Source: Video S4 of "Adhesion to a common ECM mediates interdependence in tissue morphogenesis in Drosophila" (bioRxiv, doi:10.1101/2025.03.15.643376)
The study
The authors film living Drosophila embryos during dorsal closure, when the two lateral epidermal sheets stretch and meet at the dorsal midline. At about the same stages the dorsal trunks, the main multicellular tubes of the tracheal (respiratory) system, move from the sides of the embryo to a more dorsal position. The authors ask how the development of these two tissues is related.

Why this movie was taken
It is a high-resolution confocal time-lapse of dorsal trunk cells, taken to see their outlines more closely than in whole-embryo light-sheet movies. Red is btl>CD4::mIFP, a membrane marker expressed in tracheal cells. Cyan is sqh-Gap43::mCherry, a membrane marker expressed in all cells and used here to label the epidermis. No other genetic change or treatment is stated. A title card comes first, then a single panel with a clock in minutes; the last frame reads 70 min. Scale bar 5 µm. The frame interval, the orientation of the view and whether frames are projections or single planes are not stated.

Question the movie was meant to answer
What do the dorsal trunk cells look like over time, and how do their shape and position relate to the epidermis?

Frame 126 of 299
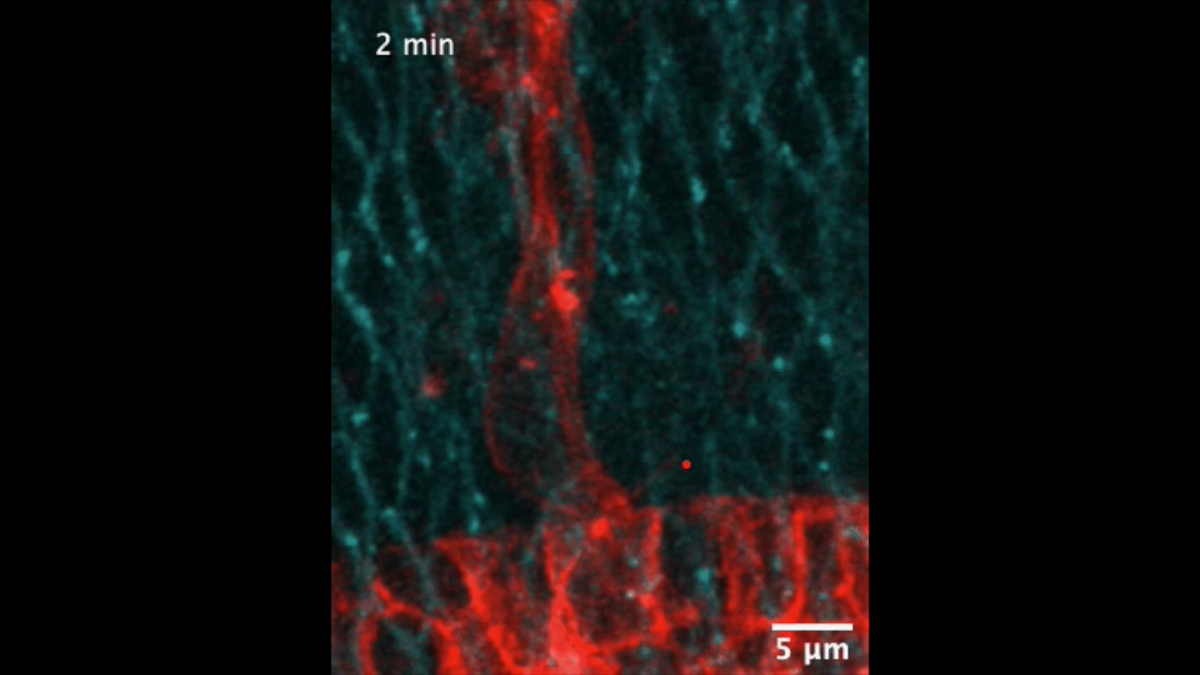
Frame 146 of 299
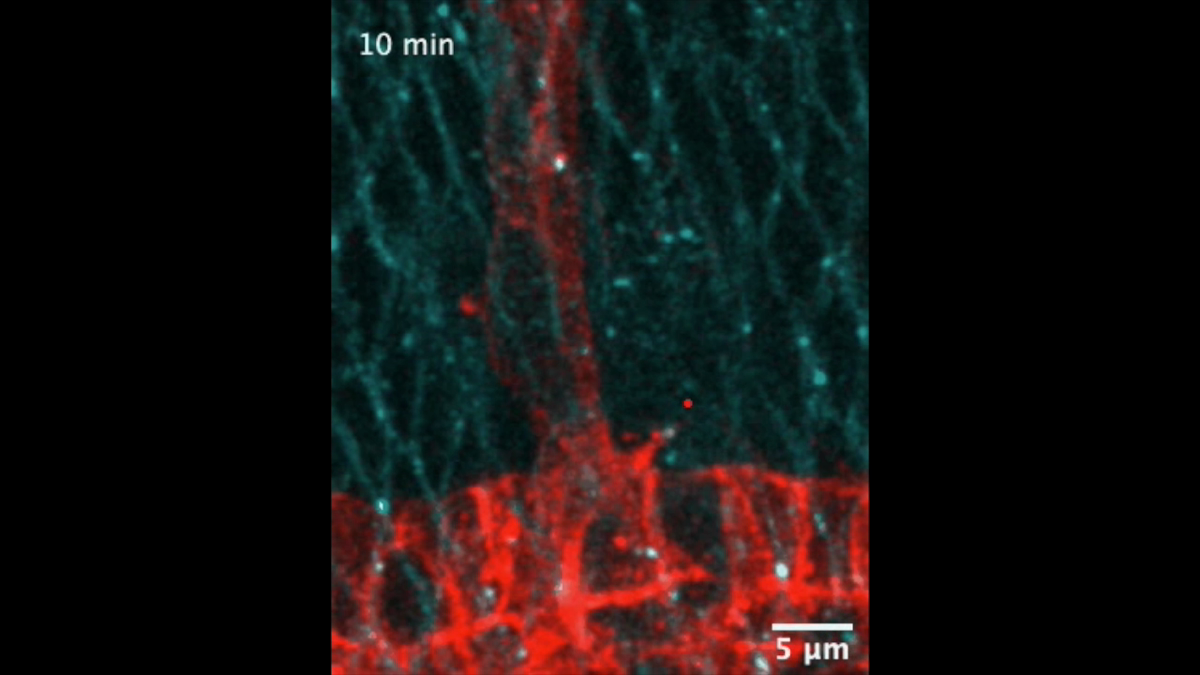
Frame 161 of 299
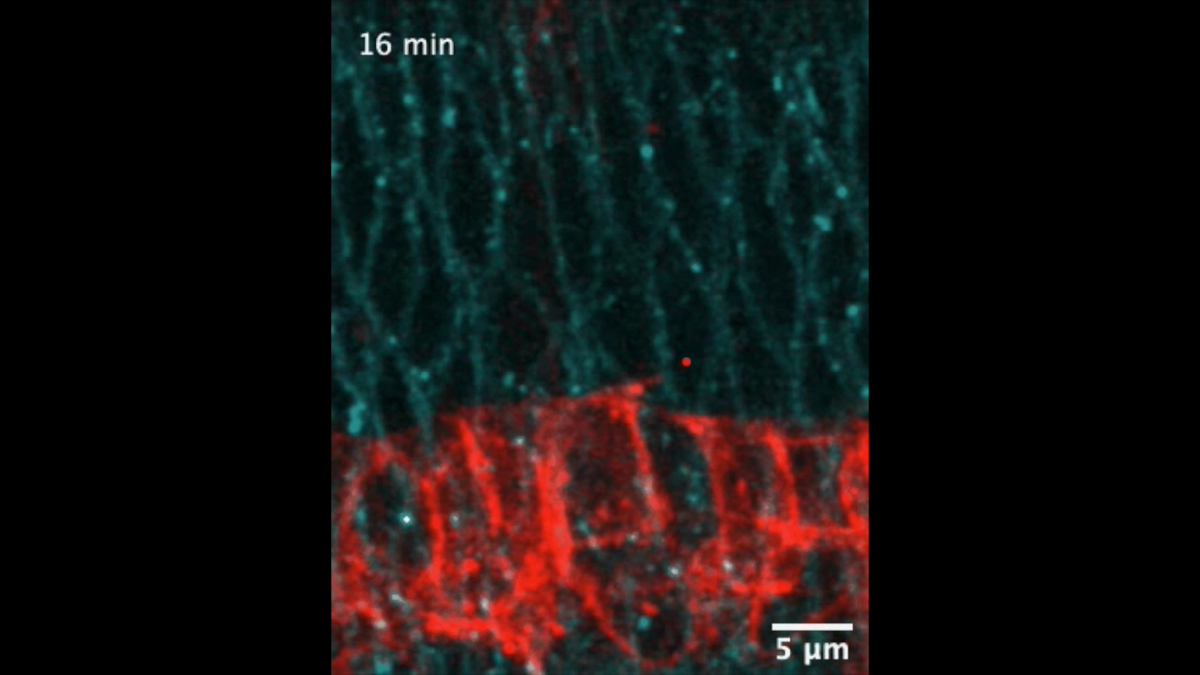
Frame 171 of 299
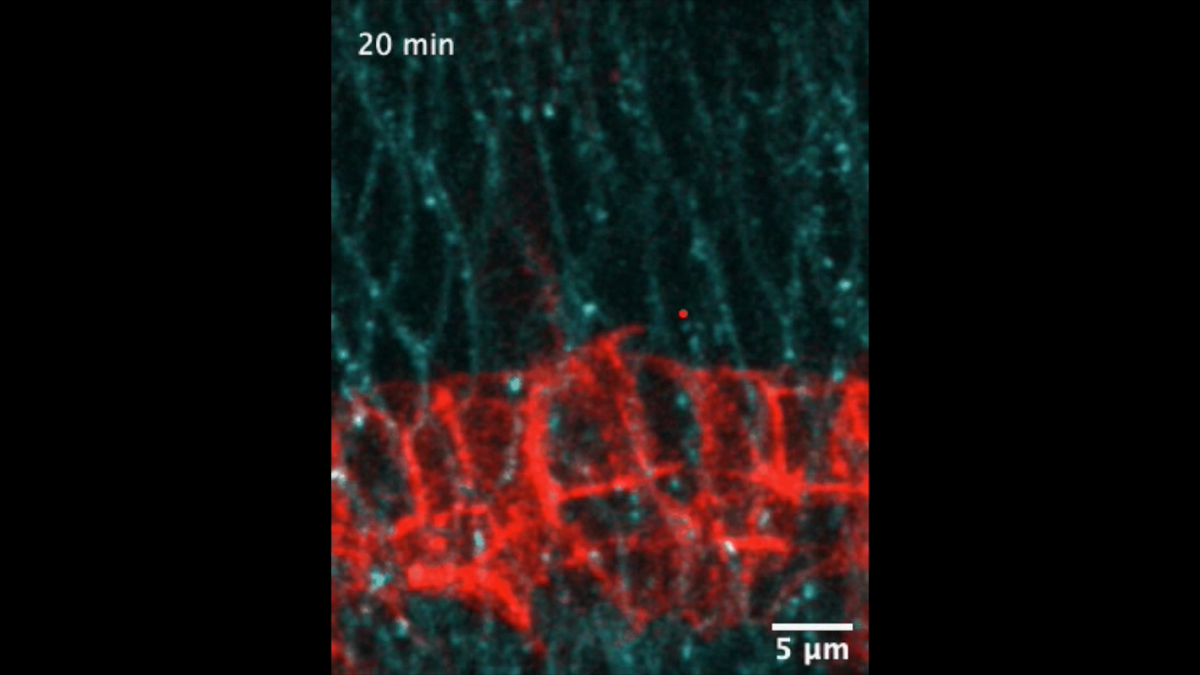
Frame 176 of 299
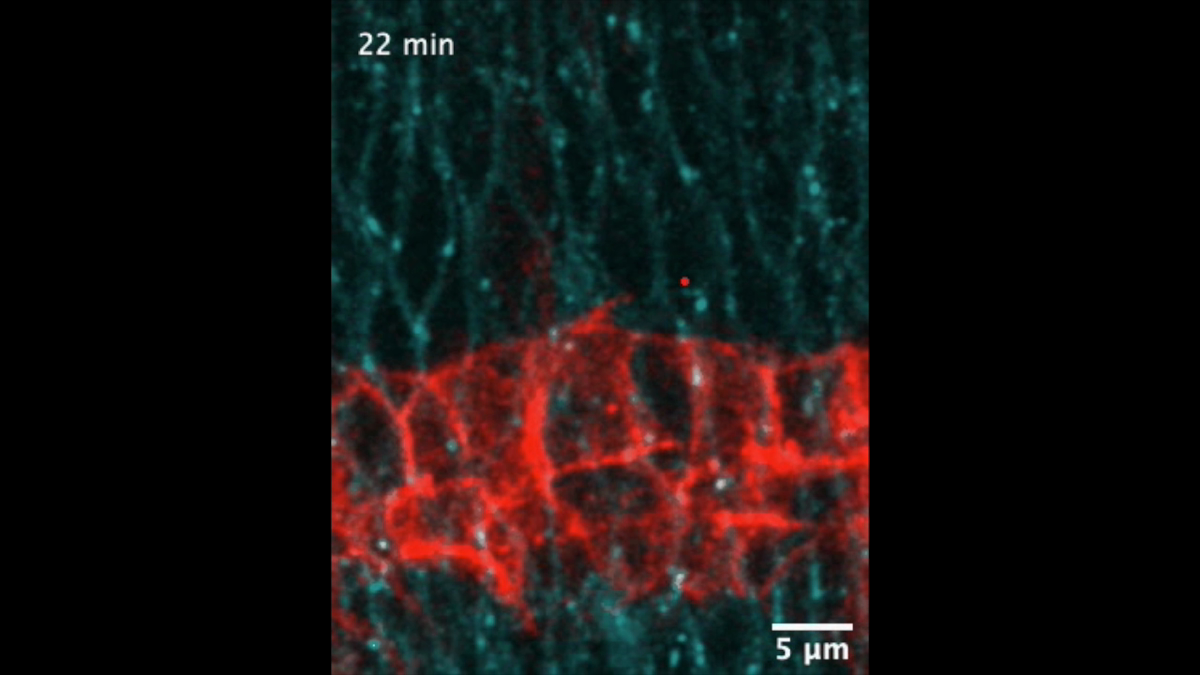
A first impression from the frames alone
Protrusions on both sides of the dim cell point toward one moving place, possibly with a handover. Seen: the branch-base cell's filament points at the mark at 2 min and ends on it at 28 min. Later that finger is steeper and stops short, while at 50 min a nearly 5 µm filopodium from the other side of the dim cell slants the opposite way and ends about 1 µm from the same mark. The mark advances smoothly with the tissue and reverses with it after 46 min. Inference: processes from different cell contacts may seek a common target, such as a tendon cell, matrix at a muscle attachment or an FGF source, and occupy it in turn. The mark is an annotation, so its placement is not independent evidence of a target.

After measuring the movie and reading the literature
Air-tube cells reach out without one shared target
In one filmed fly embryo, cells on both sides of a faint cell in the main air tube send thin projections toward the skin, but only 9 of 26 pointed at a dot the authors appear to have added, about what chance gives, so one shared target passed from cell to cell is not supported.

A shared target would need tip depth, a labelled target and an ablation test. None is possible on this single 2D movie, and the test that could be run came out against it: 9 of 26 traced processes point within 10° of the mark, against 8.2 expected by shuffling bearings within each side.

During dorsal closure, cells of the Drosophila dorsal trunk reach toward the overlying epidermis. The first reader noticed processes from both sides of a dim trunk cell that seem to aim at one moving place, perhaps in turn.

The processes are real. A branch-base filament comes within 0.8 µm of the mark at 2 min; one of 5.3 µm runs into it at 28 min. Filopodia from the other side, 4.5 and 5.5 µm long, point straight at it at 50 and 54 min and stop 1.3-1.4 µm short. They arise one cell further along than described. The 28-min filament is absent at that length 2 min before and after.

The place is the weak part. The mark has constant size, colour and brightness in a point-scanning recording, and the authors place red symbols beside protruding cells in Video S3. It is probably a pointer. It follows the tissue, so its smooth motion and reversal say nothing about a target.

Following epidermis or trunk instead gives no excess aim. Of the 7 filaments of 3 µm or more, 3 point at the mark, while another point collects 5. Synthetic processes aimed within 5° are always detected and within 10° in about 70% of runs; looser aim would be missed. In the other direction, processes lean toward the space near the mark more than random bearings (p=0.0016), as expected if each side leans dorsally and inward, or if there is a broad landing zone. Nor is there a clean handover: the left finger persists after 30 min, pointing about 30° away.

The left process steepens from about 28° to 64° between 28 and 34 min (8 traces each, one site), while trunk movement slows from 0.56 to 0.26 µm/min. The cause is untested; focus also changes in this movie.

The paper and its published version, PMC13260368, already report protrusions toward the epidermis near muscle-attachment sites, with EM contacts to tendon cells. In the passages read, neither discusses aim or exchange, and Figure 3B stops before the opposing filopodia. The paper calls the protrusions very stable; here a persistent finger coexists with brief long filopodia, rather as in attaching muscles.

The filaments are confirmed in this field. A single shared target with handover is not supported; a broad tendon-matrix zone remains plausible.

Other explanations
1. A broad shared landing zone: the paper's tendon-cell matrix, reached from different cells without precise aim or turn-taking. About 20%. For: lean better than random; EM contacts and filopodia at tendon cells. Against: unmarked in S4; a simple dorsal-and-inward lean from each side would look the same.

2. A precise common target (tendon cell, matrix focus or FGF source) occupied in turn. About 5%. For: axis hits at 28, 50 and 54 min. Against: 9 of 26 against 8.2 by shuffle; 5 of 7 long filaments fit another point better than the mark's 3 of 7; the left finger persists after 30 min aimed about 30° away, so no clean exchange; no depth. The FGF version is weaker: the paper cites trunk cells as lacking hallmarks of Bnl response.

3. Projection or focus making filaments at different depths look convergent. About 5% as main cause, and it may contribute. The dorsal branch fades after 14-16 min (frame sheets), so depth or focus changed; z-step is 0.213 µm but whether S4 is a projection is not stated.

Separate question, the mark as a real bright particle: under 5%; constant intensity and shape argue against it.

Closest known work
Nearest, opened at keyword passages: PMC13260368, the published EMBO Reports version of this study. Same protrusions, Movie EV4 and tendon-matrix conclusion. What is left beyond it: brief long filopodia beside a persistent finger, filopodia from the opposite side at 50-54 min, and steepening of the left process, all from one field.

PMC6127725 (opened at passages): muscle tips bear filopodia that fall in number and length as integrin-based tendon attachment matures. Same neighbourhood and adhesion system; different cell type, no convergence on a point.

PMC9203819 (title and opening only): FGF-source and tracheal air-sac cells recognise each other by cytonemes; larval and FGF-dependent.

PMC4728134 (title and opening only): fast stochastic growth-cone filopodia; general precedent for exploratory turnover.

No paper on handover of a target between trunk cells surfaced in five searches.

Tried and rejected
- Mark as a real object or hot pixel: rejected as unlikely.
- Convergence in mark, epidermal and trunk frames: no excess over within-side shuffles; positive control in a check.
- Pairwise axis crossings: 5 of 38 within 1 µm, wide spread.
- Epidermal-frame result is imprecise: cyan tracking weak.
- Traces were hand-seeded with the mark visible, a bias toward finding aim. Left out because they did not exceed the background maximum: 4 min, right at 10 min (4° off, so it favoured the target), faint middle at 26 and right at 42 min. Right at 24 min (2° off) and left at 10 min were kept where they met the selection. Left out although at or above background: left at 2-min-type faint branch at 52 min (82° off), isolated fragment at 54 min (25° off).
- Two middle processes at 30 and 32 min were kept; one hit (3° off), one missed (35° off).
- Mark-blind automatic tracing: not run.
- S6 splay is low contrast, descriptive only.

